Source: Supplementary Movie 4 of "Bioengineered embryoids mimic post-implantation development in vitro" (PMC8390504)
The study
The authors grow mouse embryonic stem cells (ESCs) into epiblast-like (EPI) aggregates and trophoblast stem cells (TSCs) into separate aggregates in hydrogel microwells. At 72–75 h they place one of each together in a low-attachment U-bottom well in serum-free N2B27 medium, and test how aggregate size, tissue architecture and signalling affect what follows.

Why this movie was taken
It is one of four movies comparing starting cell numbers per microwell; this one is 100 ESC/100 TSC. No inhibitor is mentioned. The description does not say whether Matrigel was used for the EPI aggregate; the standard protocol adds it. Grey is brightfield. Red is a T/Bra (Brachyury):mCherry reporter in the ESC-derived cells; green is GFP in the TSCs (the ESC line also carries Sox1:GFP, but the description assigns green to TSCs). Single panel, one frame every 2 h, printed clock 76 to 144 h of culture. Scale bar 200 µm.

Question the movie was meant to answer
Does T/Bra reporter signal change over time in this size combination, and if so when and where?

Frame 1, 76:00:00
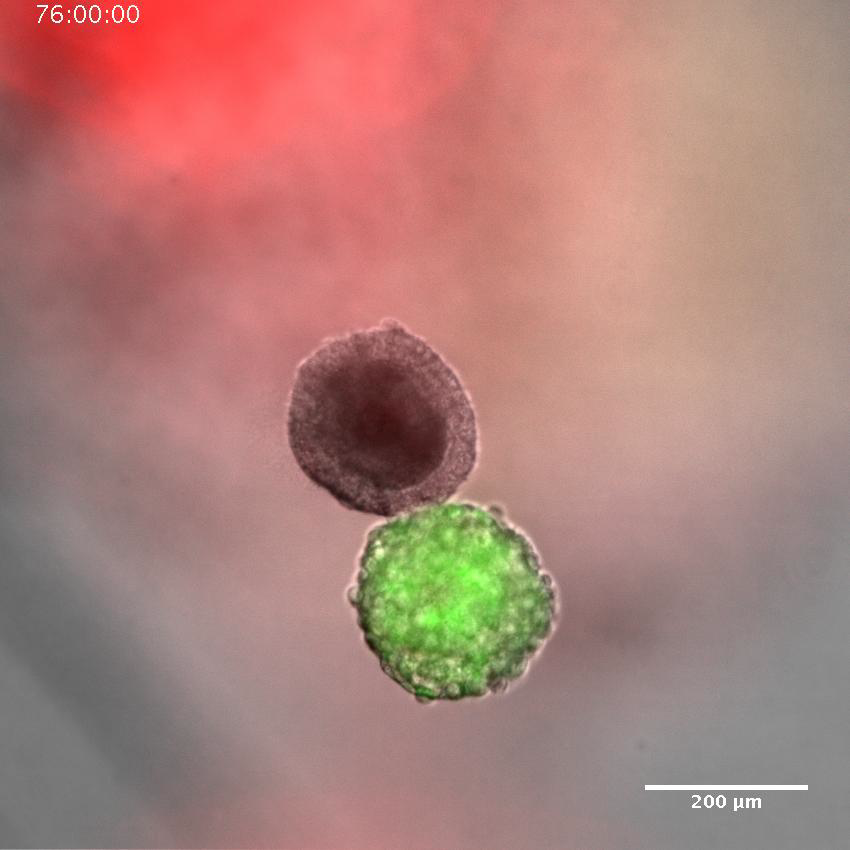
Two tissues that normally form side by side in the early mouse embryo are being reunited here. ESCs made the epiblast-like aggregate, and GFP-labelled TSCs stand in for extraembryonic ectoderm. In the embryo, extraembryonic ectoderm supplies BMP4 and proteases that activate Nodal; with epiblast Nodal and Wnt3, these switch on Brachyury on one side of the epiblast, marking the primitive streak and future mesoderm. The T/Bra:mCherry reporter therefore asks whether this pair breaks symmetry, and whether expression begins next to the TSCs, away from them, or throughout. mCherry must be made and mature, so its signal lags gene activation.

At 76 h the partners have only just met, touching over a narrow contact without merging. Each is a little over 200 µm across. The EPI aggregate has a smooth outline and a paler rim around a dark core, which suggests a polarised epithelium around a central cavity, probably holding shed or dying cells, although brightfield cannot prove a lumen. The TSC aggregate is a rough, apparently compact ball with rounded cells at its surface. The EPI tissue shows no distinct T/Bra domain: its faint tint resembles the diffuse out-of-focus haze outside it, so weak expression cannot be excluded.

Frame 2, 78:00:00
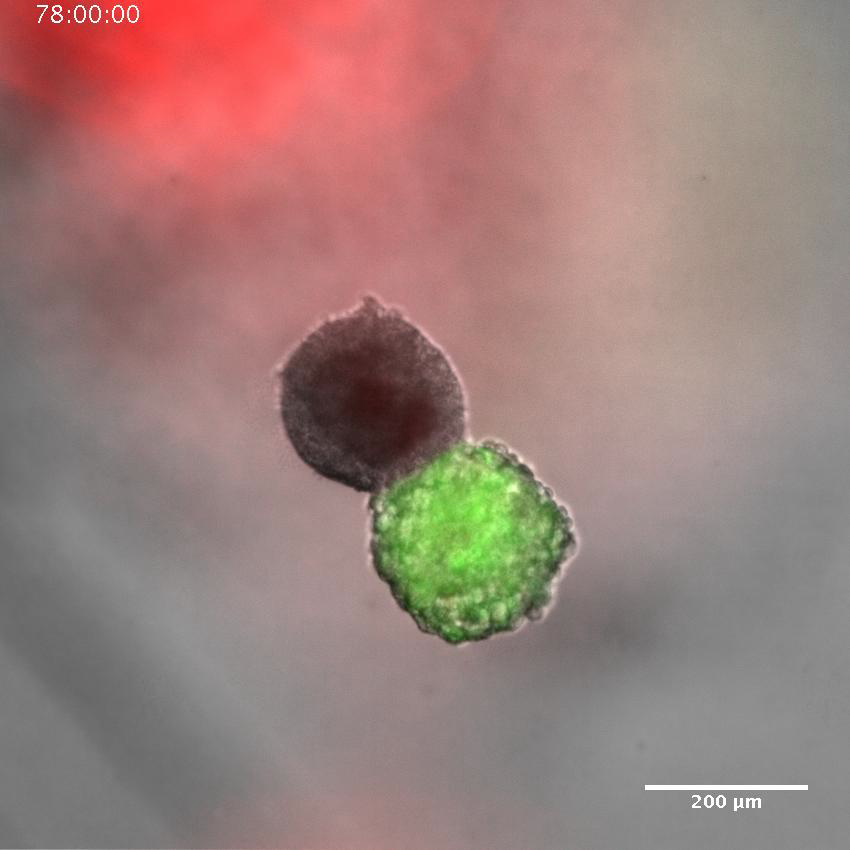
The two tissues are now sticking to each other: their contact has widened from roughly 70 to about 130 µm and their centres have drawn closer, while the boundary between GFP-positive and GFP-negative tissue stays sharp. This looks like early wetting, in which cell–cell adhesion lowers tension at the new interface and pulls the aggregates together. E-cadherin, which both epiblast and trophoblast stem cells make, probably contributes. Some of the apparent widening could be overlap as the pair turns, but the notches closing on both sides of the contact favour real spreading. A broader interface should expose more EPI cells to short-range TSC signals.

The EPI tissue's pale rim and dark core have become less distinct, more likely because it tilted or left focus than because its cavity was lost. A faint, dark T/Bra-channel tint in the core extends toward the TSC side, but similar tint was present at 76 h and dead cells could produce it, so I would not call it T/Bra onset.

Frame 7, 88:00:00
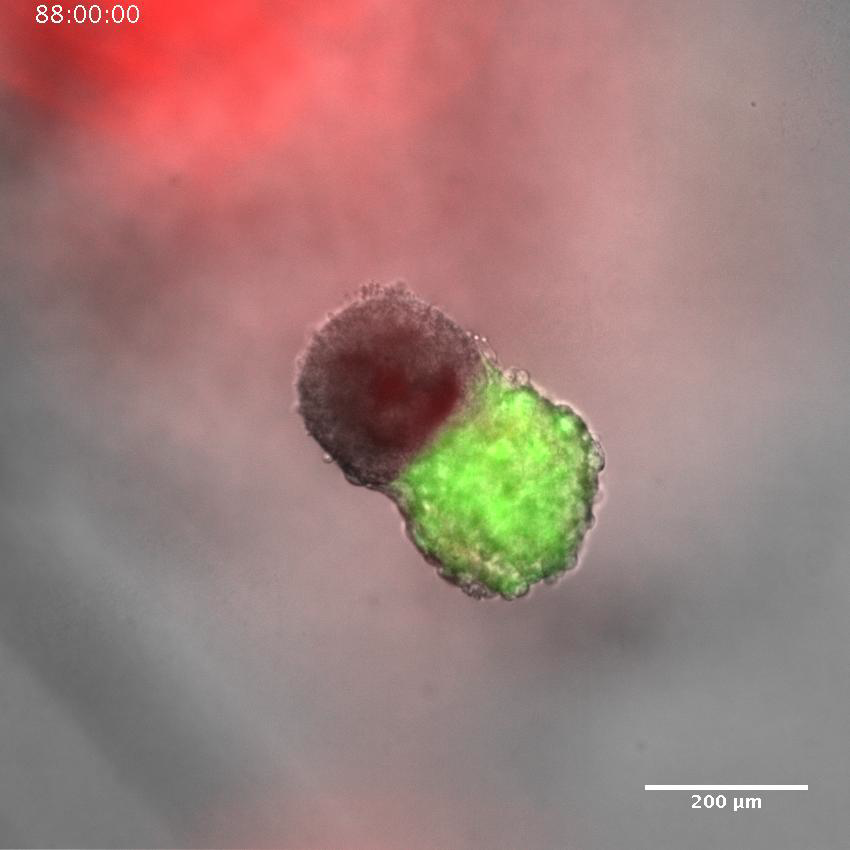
The two aggregates are now fusing into one body while keeping their tissue identities apart. Their interface has widened steadily from about 130 to 180–190 µm, their centres have moved closer, and the notches between them have become shallow. Adhesion is probably still outcompeting surface tension, yet the GFP boundary stays sharp, so the cells are not mixing broadly. By 86–88 h, small rounded cells dot the EPI flanks beside the junction. They could be TSCs creeping over the surface or cells being shed; their GFP is too weak to tell.

In the EPI tissue, the T/Bra channel has strengthened slightly into a central patch and another beside the TSC interface, while the haze outside looks unchanged. Both patches lie over the darkest clumps of the core, and the paler wall around them shows no domain of its own. That fits autofluorescent dying cells packed in the core at least as well as weak reporter onset, so a bias toward the TSCs is not established. The TSCs' brighter GFP could reflect more cells or more GFP per cell.

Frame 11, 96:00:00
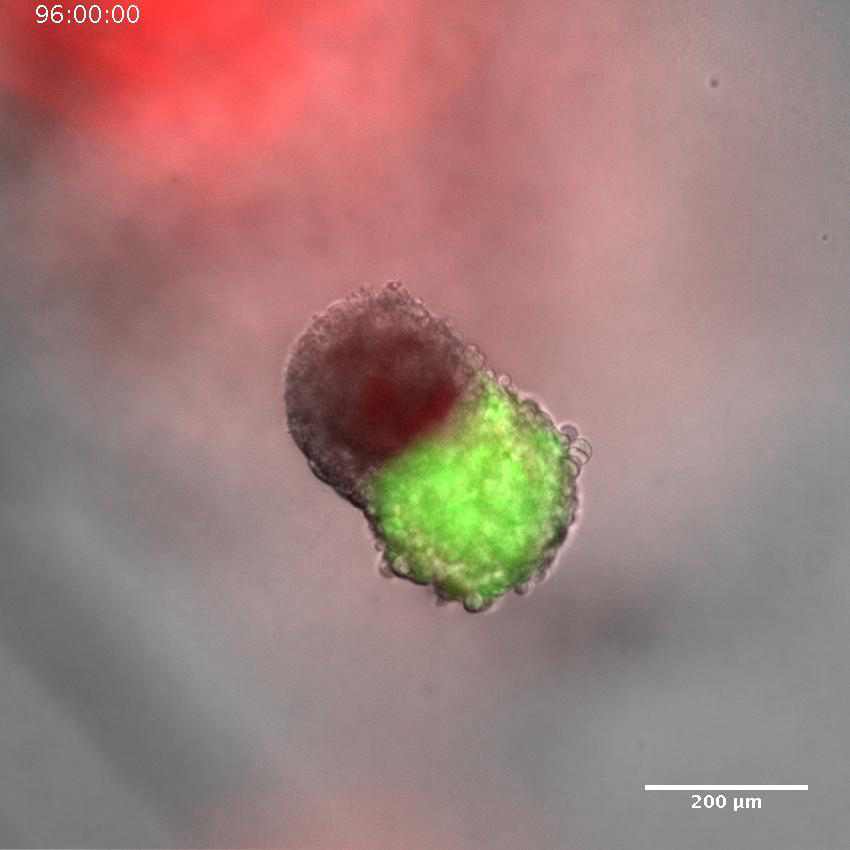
The two tissues have nearly finished rounding into one elongated body, and fusion is slowing. The GFP boundary is still about 190–200 µm long, barely more than at 88 h, while the remaining notches flatten. Adhesion and surface tension may be nearing balance, with different cell properties still keeping EPI cells and TSCs apart.

Small rounded cells now line more of the EPI flank beyond the junction, which fits gradual spreading from the TSC side, although shed cells remain possible. The TSC surface also loosens: from about 90 h, clear, swollen spheres collect on its outer edge, the largest about 25 µm across. They are probably blebbing or dying cells, while the GFP-positive mass beneath stays intact.

The T/Bra signal strengthens at most slightly, and its central and TSC-adjacent patches persist and partly join. Their stability argues against a passing focus change, but they still coincide with the darkest core clumps, so lasting debris would look the same as weak reporter activity. The EPI wall shows no T/Bra domain at either end of the interface.

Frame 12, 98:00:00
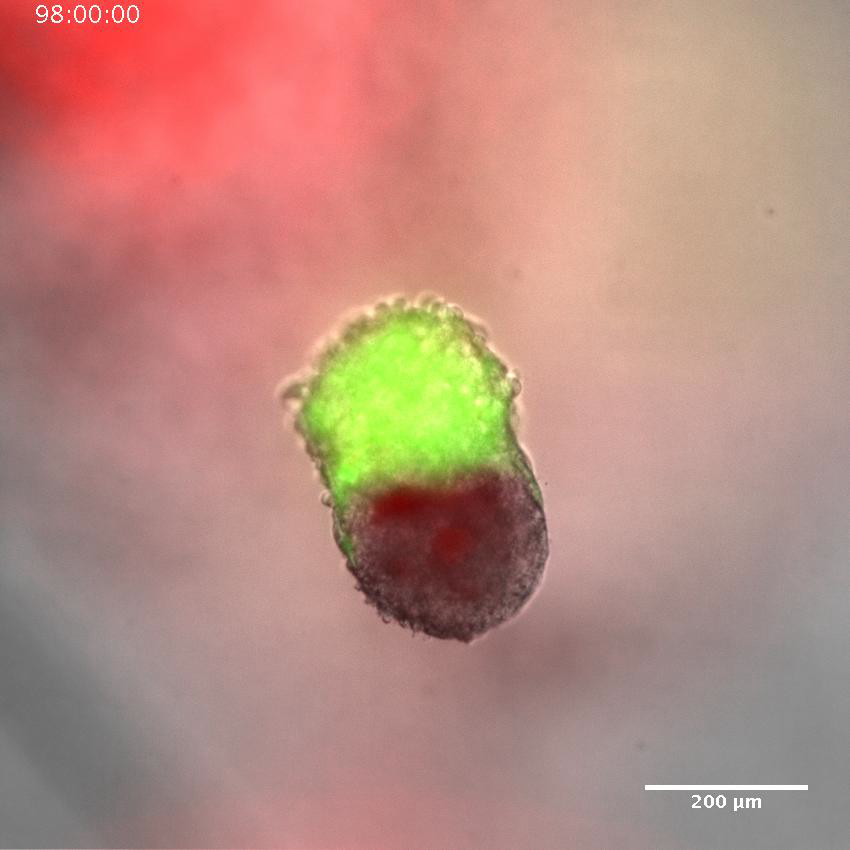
TSCs are now creeping over the outside of the EPI tissue. A GFP-positive sheet tapers along one flank for roughly 80 µm beyond the junction, with a thinner strip on the other. This favours TSCs over shed cells for at least part of the earlier flank lining. GFP and its surrounding haze both brightened, so a higher signal level may have revealed a layer already present. Its thin form suggests spreading over the EPI surface, perhaps along basement membrane or Matrigel, while the main boundary stays sharp.

The whole body has swung around, bringing the TSCs to the opposite side, and the largest swollen spheres are no longer visible. Medium movement or handling could explain both.

From this new angle, the T/Bra signal separates into a band along the TSC interface, stronger at one end, and a compact central spot. Their joining at 96 h was therefore probably overlap in projection. Both still lie over dark clumps in the core, so the band may be dying cells packed against the interface rather than local reporter activity.

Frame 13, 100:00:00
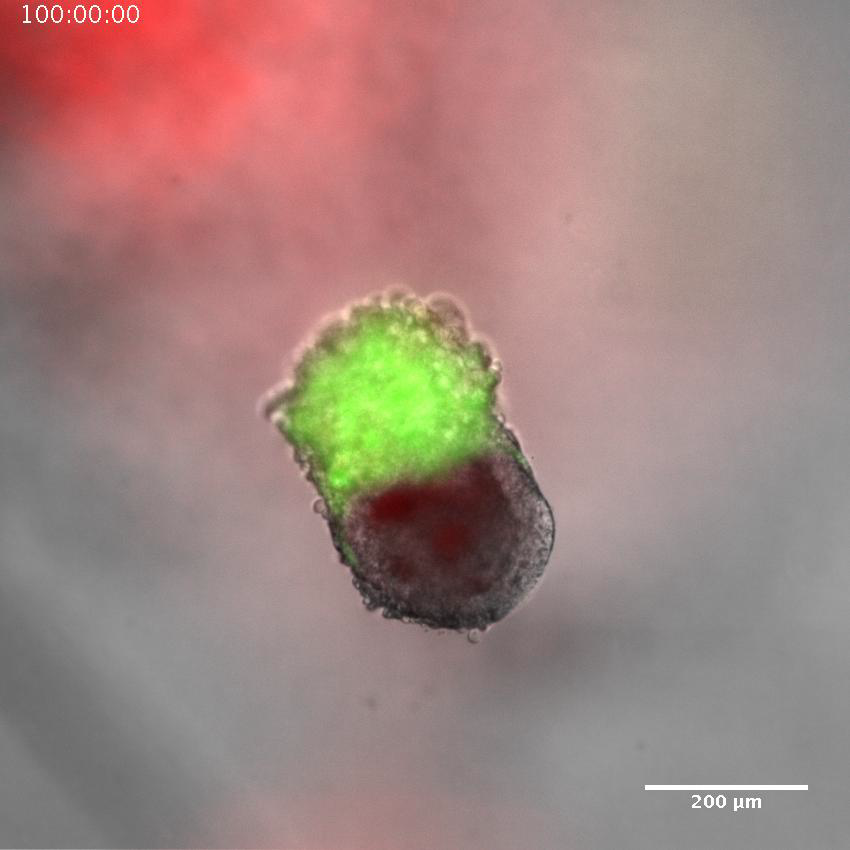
The EPI tissue still shows no T/Bra domain in its wall. The band along the interface, strongest at one end, and the separate central spot both persist as the surrounding haze falls, so haze cannot explain them. Both coincide with dark clumps in the core, however, which keeps autofluorescent debris as likely as weak reporter activity. The wall at the two ends of the interface is equally dim and no brighter than the haze beside it.

A pale rim roughly 40 µm thick is clear again along one EPI flank, around a darker interior. This supports a surviving epithelial wall, as suspected when the rim blurred at 78 h, though a lumen remains unproven.

TSCs still line both flanks as thin GFP-positive strips, now dimmer and no longer than before, so their cover shows no measurable advance. GFP also dims in the main mass, suggesting that its 98 h brightening was partly an imaging effect. A swollen sphere about 40 µm across stands at the outer TSC edge; it either swelled recently or turned back into view, probably reflecting continued surface blebbing or cell death.

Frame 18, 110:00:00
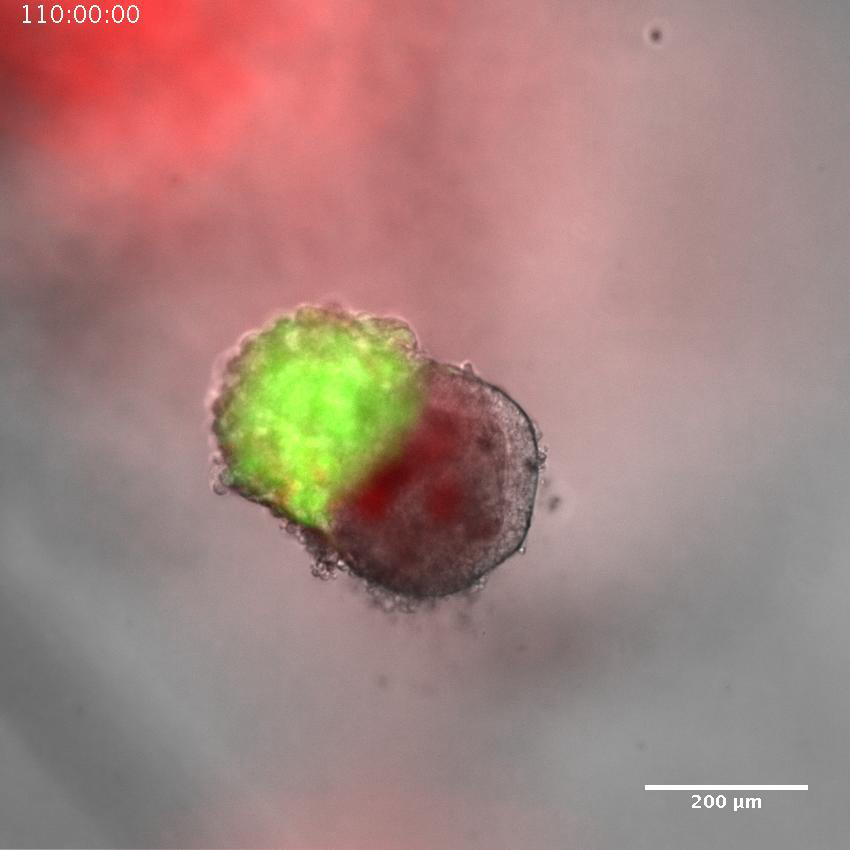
The EPI tissue is growing into a rounder body and is starting to brighten for T/Bra on one side. From about 106–108 h, T/Bra signal rises in the pale wall at one end of the TSC interface, and by 110 h this shoulder is about twice as bright as its mirror image across the tissue. Its brightness in transmitted light hardly changes, so extra haze shining through is an unlikely cause. The wall itself, not the dark core, is responding beside the TSCs, though the signal still only matches the haze outside.

The older band and central spot turn with the tissue and brighten gradually. The band stays strongest at the opposite end from this shoulder, over dark core clumps that may be debris. From about 104 h, specks of T/Bra-channel signal stand out in the TSC tissue near that end; they could be overlapping EPI-derived cells or autofluorescent dying cells.

The EPI tissue widens from about 250 to 280–290 µm, and most of its rough coat gives way to a sharp outline over a pale rim, as expected of an intact epithelium. The GFP-positive flank strips shrink to a small remnant by 106–108 h and are scarcely visible at 110 h, so the TSC spreading was not sustained. Those cells probably retracted or detached, although rotation hides some surface.

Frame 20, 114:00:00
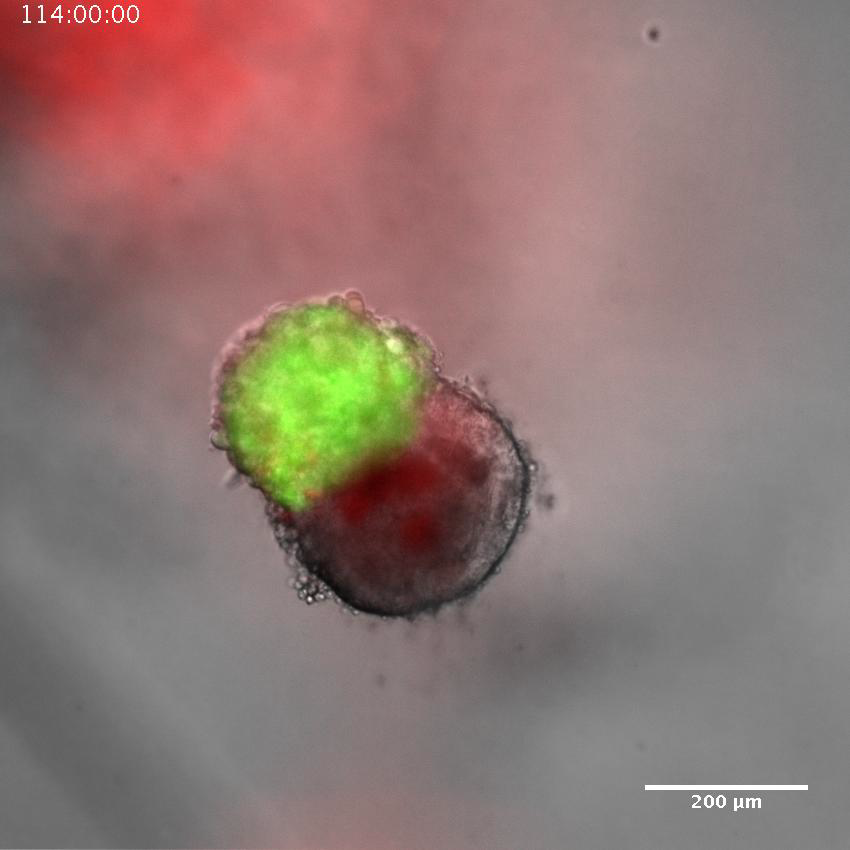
The EPI tissue is now visibly one-sided for T/Bra. The shoulder at one end of the TSC interface keeps brightening, passes the neighbouring haze from about 112 h, and stays bright at 114 h as that haze falls. The mirror-image end of the interface stays dim and the far wall dark, so the response is local. Weak reporter expression in the epithelial wall is now the best explanation: this pale tissue has not become more transparent, and it lies outside the dark core where debris would collect. It fits EPI cells beside the TSCs receiving BMP, Nodal and Wnt signals, although this movie does not report them.

The dark patches along the interface now look more continuous and less lopsided, but the pair turned by roughly 15°, so different depths may simply overlap. The separate central spot persists.

Growth continues slowly, with the EPI tissue widening by perhaps 10 µm, and the GFP boundary stays sharp. Rounded cells remain clustered on the EPI flank by the junction, as expected of loosely attached, shed or dying cells rather than a spreading sheet. The T/Bra-channel specks stay inside the TSC edge and turn with it, showing no clear invasion.

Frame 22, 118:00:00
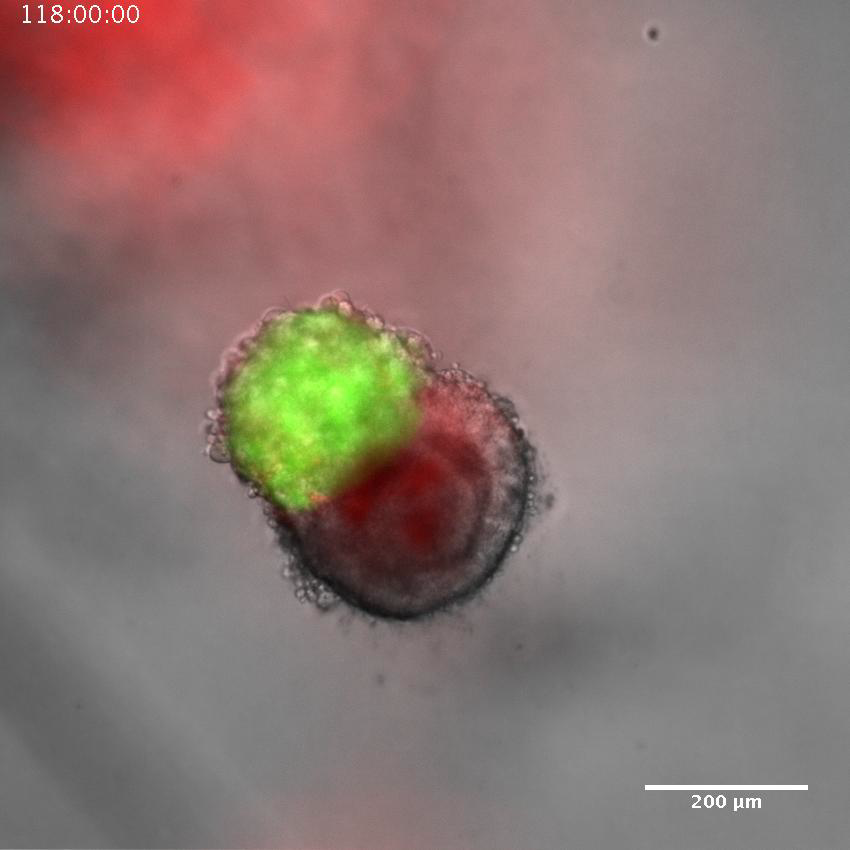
The EPI tissue is strengthening its one-sided T/Bra response while its internal layers show more clearly. At the end of the interface opposite the T/Bra-channel specks, the shoulder bulges slightly and its T/Bra signal climbs to well above the nearby haze by 116 h, then holds at 118 h. The tissue there is no paler than before and the haze is no brighter, so transmitted haze does not account for the rise. The other end of the interface and the far wall stay dark. EPI cells in this part of the wall are probably expressing the reporter, though still weakly.

A dark contour comes into view by 116 h and is clearer at 118 h, separating an outer layer about 50 µm thick from the core on the side away from the TSCs. This fits an epithelial wall around a cavity or packed core, and the contour could be its inner surface. A small tilt or focus change could also have revealed it, so it need not have just formed.

The band and central spot persist and brighten a little. The spot, and the middle of the band in projection, lie inside the contour and over dark clumps, so core debris remains a likely source. More small rounded cells edge the bright flank, probably through shedding; the GFP boundary stays sharp.

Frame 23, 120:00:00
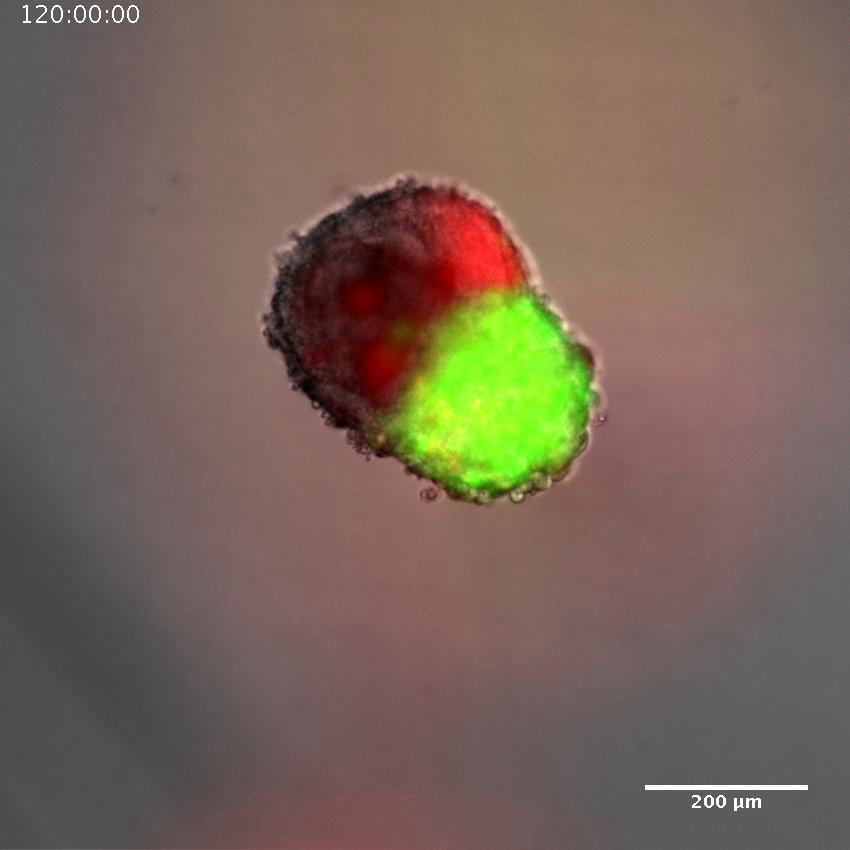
The EPI tissue's T/Bra asymmetry, building at one shoulder since about 110 h, is now unmistakable. T/Bra is strong in one compact domain, roughly 110 by 130 µm, which fills the wall at one end of the TSC interface while the far wall stays dark. This resembles primitive-streak onset, with BMP, Nodal and Wnt signalling probably crossing a threshold in EPI cells beside the TSCs.

The domain is the same shoulder seen from the other side. The pair has flipped, and the T/Bra-channel specks, the central spot and the patch by the interface all appear in mirror-image positions, with the strong domain where the weak one was. A jump this large in 2 h is therefore probably only part accumulation. The shoulder may now face the objective with less tissue in the way, and GFP and green haze brightened too, as they did at 98 h. The domain still far exceeds the haze.

The central spot and interface patch persist as compact, dark bodies inside the wall, unlike the pale, bright domain, which fits core debris. A faint GFP patch inside the EPI tissue could be TSCs or Sox1:GFP.

